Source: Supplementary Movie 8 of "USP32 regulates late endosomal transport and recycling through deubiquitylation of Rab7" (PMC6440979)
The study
The authors deplete deubiquitylating enzymes with siRNA in cultured human cells and examine the organisation, movement and cargo traffic of endosomes, mainly by confocal microscopy.

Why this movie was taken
It belongs to a set of live recordings of the trans-Golgi network (TGN) and acidic compartments in control cells and in cells depleted of USP32 or USP8. This one is USP8 depletion (siUSP8). The cells are human melanoma MelJuSo cells stably expressing TGN46-GFP (green, TGN-derived membranes) and labelled with Lysotracker DeepRed (magenta, acidified organelles); overlap looks pale or white. It is a single-panel perinuclear zoom from Supplementary Movie 7. In that parent movie, dashed white lines mark nuclei and cell boundaries as they were at t=0; the outline at left here is presumably the nucleus, but is not labelled. The parent movie was taken at 5 s per frame and plays at 10 fps; this file has 100 frames. No clock or scale bar is visible in the zoom.

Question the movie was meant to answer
In a cell depleted of USP8, how do TGN46-GFP membranes and acidified organelles behave and relate to each other over time?

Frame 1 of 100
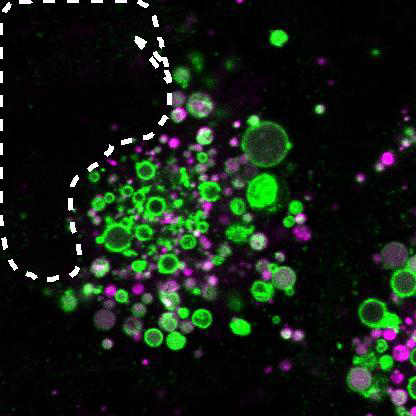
In a melanoma cell, TGN46 normally cycles from the trans-Golgi network to the plasma membrane and back through endosomes, so most of it sits in a compact ribbon of cisternae and tubules beside the nucleus. Separately, endosomes acidify by proton pumping as they mature towards lysosomes, and Lysotracker, a weak base, collects in those acidic lumens. In other cells, USP8 removes ubiquitin from endosomal cargo and stabilises the ESCRT-0 sorting proteins, and losing it enlarges early endosomes (PMC10783432). The movie asks whether TGN46 membranes and acidic organelles stay distinct, make contact or merge without it.

The system is already strongly altered. The control cells of the same series keep a compact TGN46 ribbon largely apart from small, evenly round acidic organelles. Here TGN46-GFP instead outlines many swollen, round vacuoles clustered in the bay of the nucleus, the largest about 6.5 µm across, with more in a neighbouring cell. Many have dark lumens, so they are TGN46-bounded but not detectably acidic. Others carry Lysotracker inside a TGN46 rim, or both signals throughout, suggesting mixed identity. Small Lysotracker-only organelles crowd between them. The TGN46-filled bodies may hold internalised membrane, though a section grazing a vacuole's surface would look similar. One frame cannot separate fusion from retained cargo or failed recycling.

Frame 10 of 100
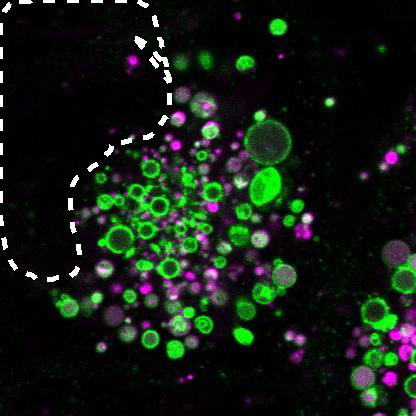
Two small TGN46-rimmed vacuoles in the upper cluster fuse, while most other compartments keep their identities. If the parent movie's frame interval holds, their rims lie against each other for about 35 s; then, within a single 5 s step at about 45 s, vacuoles 1.4 and 1.55 µm across give way to one round vacuole about 2.0 µm across, close to the 2.1 µm expected if their membranes are pooled. Its lumen is dark, so non-acidic TGN46 membrane has joined its like, and these vacuoles keep working fusion machinery.

The larger TGN46-rimmed vacuoles drift only slightly and their lumens do not visibly gain Lysotracker, so they are long-lived compartments, not vacuoles caught in the middle of acidifying. Small Lysotracker organelles change neighbours faster, probably through short motor-driven runs plus jostling. A strongly acidic organelle stays against one TGN46-rimmed vacuole through most of the interval without obvious mixing, and small TGN46 bodies stay attached to the largest vacuole and to the large one near the nucleus. These could be tethered neighbours or buds that have not separated. The large TGN46-filled body becomes more elongated, showing that it is deformable, or that it turned. I see no clear fission.

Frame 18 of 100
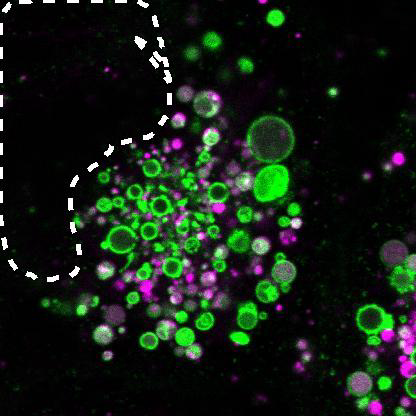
The contacts between compartments now look more transient, while the main vacuoles still keep their identities. The strongly acidic organelle remains against its TGN46-rimmed partner for another 40 s or so without visible mixing, which strengthens the case for docking or tethering over rapid fusion. By contrast, the small body on the largest vacuole fades and is gone; it may have detached, been absorbed or left focus, so that attachment was not permanent as my last note implied. A Lysotracker spot then appears within this vacuole's outline, probably an organelle passing above or below, or inside it, since the lumen as a whole stays weakly labelled.

The mixed vacuole near the upper nucleus now shows Lysotracker along one side of a TGN46-rimmed, darker lumen, suggesting separate internal or attached domains that turned into view. The TGN46-filled body broadens again, so its earlier elongation was reversible. Below the nucleus, a rimmed vacuole disappears among small TGN46 bodies; fragmentation and movement out of focus are both possible.

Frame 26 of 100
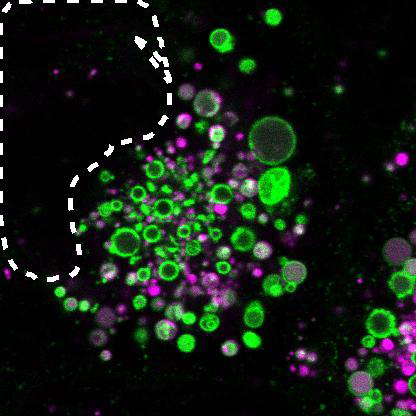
The vacuoles prove more mobile than I suggested. Below the nucleus, what appears to be one mixed vacuole, about 3 µm across, moves outward by some 5.5 µm within a single 5 s step, then drifts part of the way back and dims. That is about 1 µm per second, the speed of a microtubule motor, so the sudden run followed by slow drift suggests a brief pull and release, with the dimming probably due to movement out of focus. Large size therefore does not always anchor these compartments.

Some TGN46-filled bodies were probably vacuoles cut near their surface. The one above the cluster resolves into a rim around a darker lumen, while a rimmed vacuole at the lower edge becomes a blurred disc. The largest filled body still stays brightly filled, though with dimmer patches, so retained internal membrane remains plausible there.

The strongly acidic organelle still abuts its TGN46-rimmed partner without visible mixing. The Lysotracker spot within the largest vacuole's outline shifts from one side to the other in about 25 s and is then lost. It could be a small body wandering through the lumen, or separate organelles passing above or below.

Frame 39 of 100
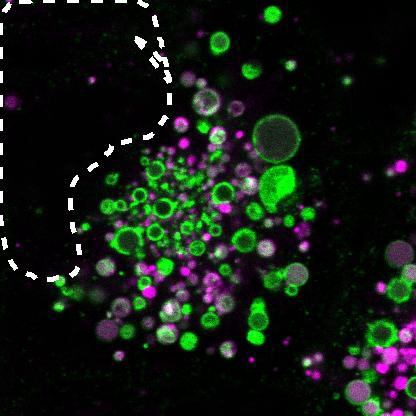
TGN46-bounded compartments now remodel their shape more than their identity. In the lower cluster, a round vacuole thickens on one side, its dark lumen narrows, and within roughly 45 s it reads as a compact, TGN46-filled body. It may be losing fluid and folding its spare membrane, although rotation or a drift toward its surface in the optical section could look the same. It gains no obvious Lysotracker, so this does not look like acidification.

The largest filled body stretches into a tapered tail, and the vacuole beside the nucleus goes from round to angular, suggesting pulling by motors or at contact sites. Further out, an oval compartment resolves into a rimmed vacuole with a TGN46-rich cap: either budding or two joined bodies turning into view. No separation is seen.

One mixed vacuole sharpens to show a bright patch carrying both labels, which persists within its outline, supporting stable internal domains. The docked acidic organelle still has not mixed with its partner.

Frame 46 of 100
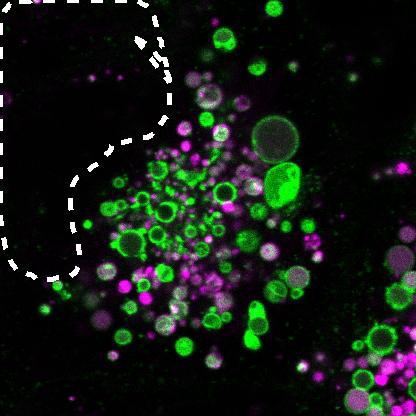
The TGN46-bounded compartments behave as flexible sacs that deform and recover. Within about 35 s the largest filled body draws in its tapered tail and becomes a smooth oval, so whatever stretched it, a motor pull or a contact, probably let go. Its bright region persists beside a dimmer one, consistent with membrane packed into part of the lumen, though overlapping bodies could look similar.

A compact body in the lower cluster, probably the one I described as filling in, again shows a darker interior, which favours rotation or focus over lasting collapse. Nearby, a rimmed vacuole blurs into a dim disc, as expected when the section grazes its surface.

The mixed vacuole with the bright patch narrows and lies against a pale neighbour. That neighbour was probably already there, so this is not clear fission. The patch survives the change in shape, and the docked acidic organelle remains unmixed with its partner.

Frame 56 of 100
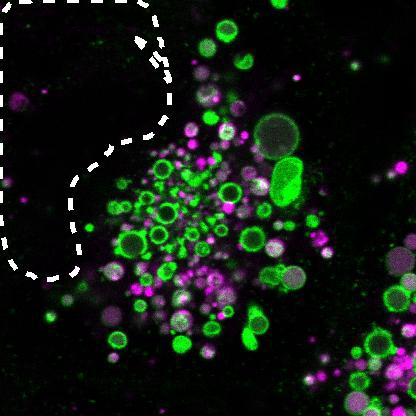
The acidic organelles now seek out and hold contacts without merging. In the lower cluster, two strongly Lysotracker-positive organelles come together within about 10 s and stay paired, one dimming and brightening as it probably shifts in depth, yet they are still two. Nearby, a small TGN46-rimmed vesicle separates from the larger vacuole beside it and gains an acidic partner, which stays attached for roughly 40 s while its lumen remains dark. The older docked pair is also unmixed, so tethering without content exchange looks common here, though this movie cannot tell whether USP8 loss causes it.

A blurred TGN46 disc resolves into a rim around a dark lumen, another apparent solid body that was a surface section. The largest body now shows a bright lower portion beneath a dimmer upper one, strengthening the case for separate internal domains. In a lobed chain, the upper TGN46 lobe blends into its rimmed partner; fusion or rotation could explain this.

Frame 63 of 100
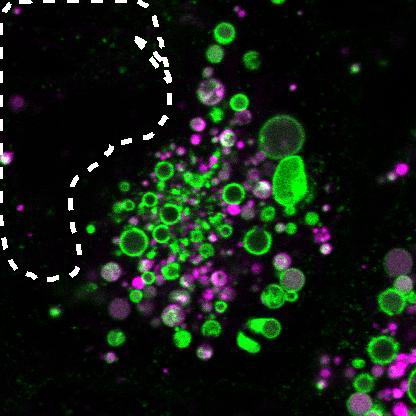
Contacts between these compartments are now being rearranged faster than their contents mix. The lobed chain swings through a large angle within about 35 s, and its upper TGN46-filled lobe reappears as a distinct body beside the rimmed vacuole. The apparent blending I described earlier was therefore rotation rather than fusion. The lower body, which touched the chain, ends up separated by a clear gap, so that link was a releasable contact.

A TGN46 body also pivots around its Lysotracker-containing neighbour, exposing a small rimmed vesicle between them, while a second mixed vacuole drifts in and docks. Motor forces acting on tethered groups probably drive such turning.

The bright acidic pair in the lower cluster becomes a single body within about 10 s, but probably not by fusing. One partner dims and shrinks over two or three frames while the other grows neither brighter nor larger than before, as expected if the first sank out of the section. The survivor sits against another small TGN46-rimmed vesicle, whose lumen stays dark. The rimmed vesicle further out loses its acidic partner, whereas the long-docked pair persists unmixed.

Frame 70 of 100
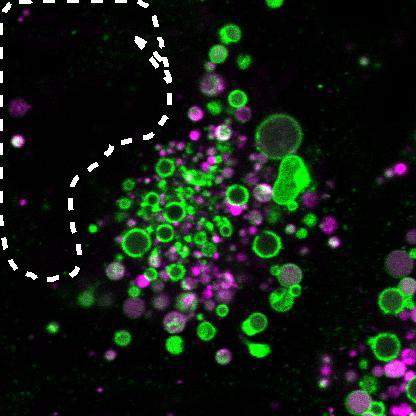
Docking between these compartments is selective: some contacts last while others break within seconds. The long-docked acidic organelle still abuts its partner, whose lumen stays dark. In the lower cluster, the bright acidic body stays pressed against a small TGN46-rimmed vesicle, also without visible mixing. By contrast, another acidic organelle touches the chain's TGN46-filled lobe for only about 10 s, and the mixed vacuole that had docked beside the chain's neighbour pulls away and is lost, so that docking was reversible.

The chain's lobe shortens and hugs its rimmed partner, while the separate body below swings round and draws out a thin, pointed tip that is still there at the end of the interval. The largest filled body becomes waisted and bulges sideways. These soft, excess membranes are probably being pulled by motors or contacts, though rotation contributes; none divides.

Further out, a rosette of small acidic organelles comes to look like one smoother body. Clustering followed by fusion is possible, but a focus shift could blur them together.

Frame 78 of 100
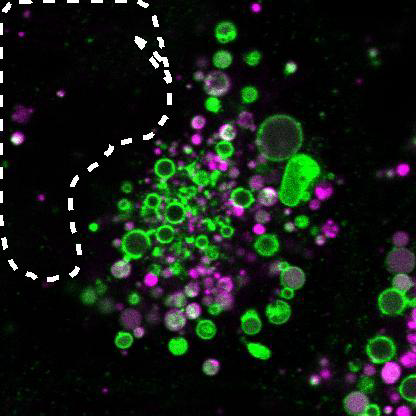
Compartments continue to swap neighbours without clearly mixing contents. A mixed vacuole keeps its small rimmed companion, while the larger TGN46-rich body beside them pulls away within about 20 s, leaving a gap; that contact was releasable too. The nearby lobed pair swings its TGN46-filled lobe to the opposite end, mostly within about 10 s, yet stays joined. A sudden turn after relative quiet suggests a motor pull acting on a tethered group.

New contacts also form. A strongly acidic organelle arrives beside a large rimmed vacuole and stays for about 35 s without filling its lumen with Lysotracker, and the long-docked pair is still unmixed. In the lower cluster, a patch seen over a mixed vacuole gives way to a separate body carrying both labels; it may be an overlying organelle sliding off, though budding or arrival from another depth is possible.

The outer acidic body looks granular again, so its earlier smoothing was probably focus, not fusion. The largest body's dim part now appears bounded by its own rim, favouring two joined or nested compartments.

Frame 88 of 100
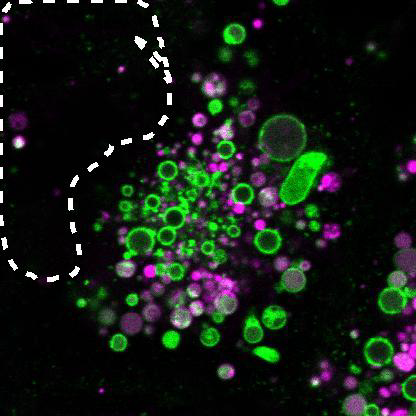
The softest TGN46 membranes are now pulled into points and tubules that recoil without dividing. At the lower edge, the spindle-shaped body's thin tail lengthens within about 10 s, with a faint acidic organelle about 2 µm away beyond its tip, then shortens over the next 30 s or so. A motor or a transient contact could pull the tubule until it lets go; no carrier clearly leaves. Nearby, the cap on a rimmed vacuole sharpens into a peak but stays joined. The largest body loses its lobed outline and becomes a tapered rod with a rim around a dimmer interior, so the two parts I separated last time may be one deformable sac, although rotation contributes.

In the centre of the cluster, two dark-lumened TGN46-rimmed vacuoles close the gap between them and stay pressed rim to rim for about 40 s, still as two separate circles. A mixed vacuole gradually sharpens beside the lower acidic cluster, probably rising into focus rather than forming. The upper mixed vacuole now shows a Lysotracker-rich patch beside dark areas, supporting internal domains. The long-docked acidic organelle remains unmixed with its partner, and the one beside the outer vacuole stays close without filling its lumen.

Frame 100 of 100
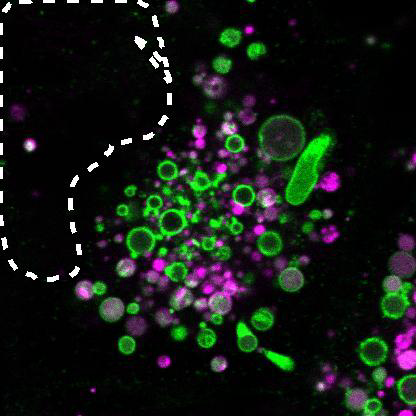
Two TGN46-rimmed vacuoles in the centre of the cluster now fuse. After at least 50 s pressed together, they turn from two circles into one elongated sac without a partition within a single 5 s step, and round up over the next 15 s, probably under membrane tension. Vacuoles 2.9 and 2.3 µm across become one of about 3.5 µm, between the 3.4 µm expected from pooled contents and the 3.7 µm from pooled membrane, which argues against one simply leaving focus. The lumen stays dark, so like has fused with like.

At almost the same moment, the small TGN46-rimmed vesicle in the lower cluster probably merges with the vacuole beside it: two rims give way to one wider rim, with no loss of TGN46 signal from the pair. The enlarged vacuole then sends a short TGN46-rich point toward the acidic organelle that had been docked on the small vesicle, as if that contact had survived; part of the vesicle lying out of focus could look similar. The long-docked acidic organelle is still unmixed at the end, so contact without mixing fits TGN46–acidic pairs better than TGN46–TGN46 pairs.

The spindle-shaped body again draws out a tail, and a faint acidic organelle stays beside its tip for nearly a minute and closes in on it, supporting a tether or a shared pull. The largest body stretches into a longer, waisted rod; neither divides. Fusion outpacing visible fission could help keep these compartments swollen.

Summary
TGN46 normally cycles between the TGN, plasma membrane and endosomes, while maturing endosomes acidify. In this USP8-depleted cell, TGN46-GFP already outlines swollen vacuoles at the start, up to about 6.5 µm across, among small Lysotracker-positive organelles and bodies carrying both labels. Times assume 5 s per frame, about 8 min in all.

Most trackable TGN46-rimmed vacuoles kept darker, non-acidic lumens throughout. Acidic organelles docked, moved and changed partners around them, but one stayed beside the same vacuole for essentially the whole recording. Lobed groups rotated, and many apparent mergers or splits could be explained by rotation or focus, including the loss of one of two paired acidic bodies at about 4.7 min.

TGN46 vacuoles did fuse with each other. Two small ones merged at about 45 s and two central ones at about 7.5 min, each within one 5 s frame after more than half a minute in contact. A small vesicle probably merged with its neighbour in the lower cluster, also at about 7.5 min. The largest TGN46-filled body stretched and recoiled repeatedly, ending as a long rod. A spindle-shaped body extended and retracted a tail. No clear fission or departing carrier was seen.

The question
The movie answers this largely at the level of organisation. TGN46 membranes form swollen, mobile, deformable vacuoles that mingle closely with acidified organelles. In control cells of the same series, TGN46 stays in a compact ribbon with no such vacuoles, and the other USP8-depleted cells in the parent movie are vacuolated too, so the swelling goes with the depletion. At matched display thresholds, TGN46 signal covers roughly half to three quarters of the Lysotracker-positive area here, well above the third or so expected by chance, against under about a quarter in two control cells; display scaling could differ between movies. TGN46 thus accumulates on acidified organelles as well as around non-acidic vacuoles. In the USP32-depleted cell of the companion zoom, TGN46 instead rims large, strongly acidic spheres while much of the Golgi mass remains, so the two depletions look different.

Frames 1, 26, 56, 70 and 100 show persistent non-acidic vacuoles and the long-docked acidic organelle, while frames 9–10 and 90–91 show fusion between TGN46 vacuoles. However, no TGN46 vacuole was clearly seen acidifying or fusing with an acidic organelle, so how the mixed bodies arise remains unknown. The swelling predates the recording, and a single optical section hides some contacts. Proof that USP8's enzyme activity matters needs rescue, and recycling or degradation needs cargo assays.

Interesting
1. Docking persists without visible mixing. One acidic organelle stays against a TGN46-rimmed vacuole for about 8 min. This could be a stable tether whose fusion step is blocked, or two organelles held together by crowding. Confidence in the association is high, in a tether low. Fast volumetric imaging, a luminal dye chase and correlative electron microscopy would test this.

2. TGN46 vacuoles fuse with each other. Two clear mergers and one probable one suggest that like compartments retain working fusion machinery, and repeated fusion could help enlarge them. The central pair drew together over several minutes and touched for at least 50 s before fusing, so contact that has not yet led to fusion is not proof of a block. Confidence in the two clear events is high, in their importance low. Photoactivating one vacuole's membrane, counting fusions in control and USP8-depleted cells, and disrupting candidate SNAREs would test it.

3. Tails extend without clear scission. The spindle-shaped body's tail points toward a faint acidic organelle twice, the second time for nearly a minute, suggesting motor pulling, a contact site or a failed carrier. Confidence in the stretching is high, in failed scission low. Imaging microtubules and sorting nexins, applying nocodazole, and re-expressing active or catalytically inactive USP8 would separate these explanations.

4. A wandering Lysotracker spot. In about a third of frames a spot appears within the outline of the largest vacuole, at changing positions, but almost never over nearby peripheral cytoplasm. It may be an acidic body loose in the lumen, or organelles passing above and below. Confidence that it lies inside is low; fast z-stacks would tell.

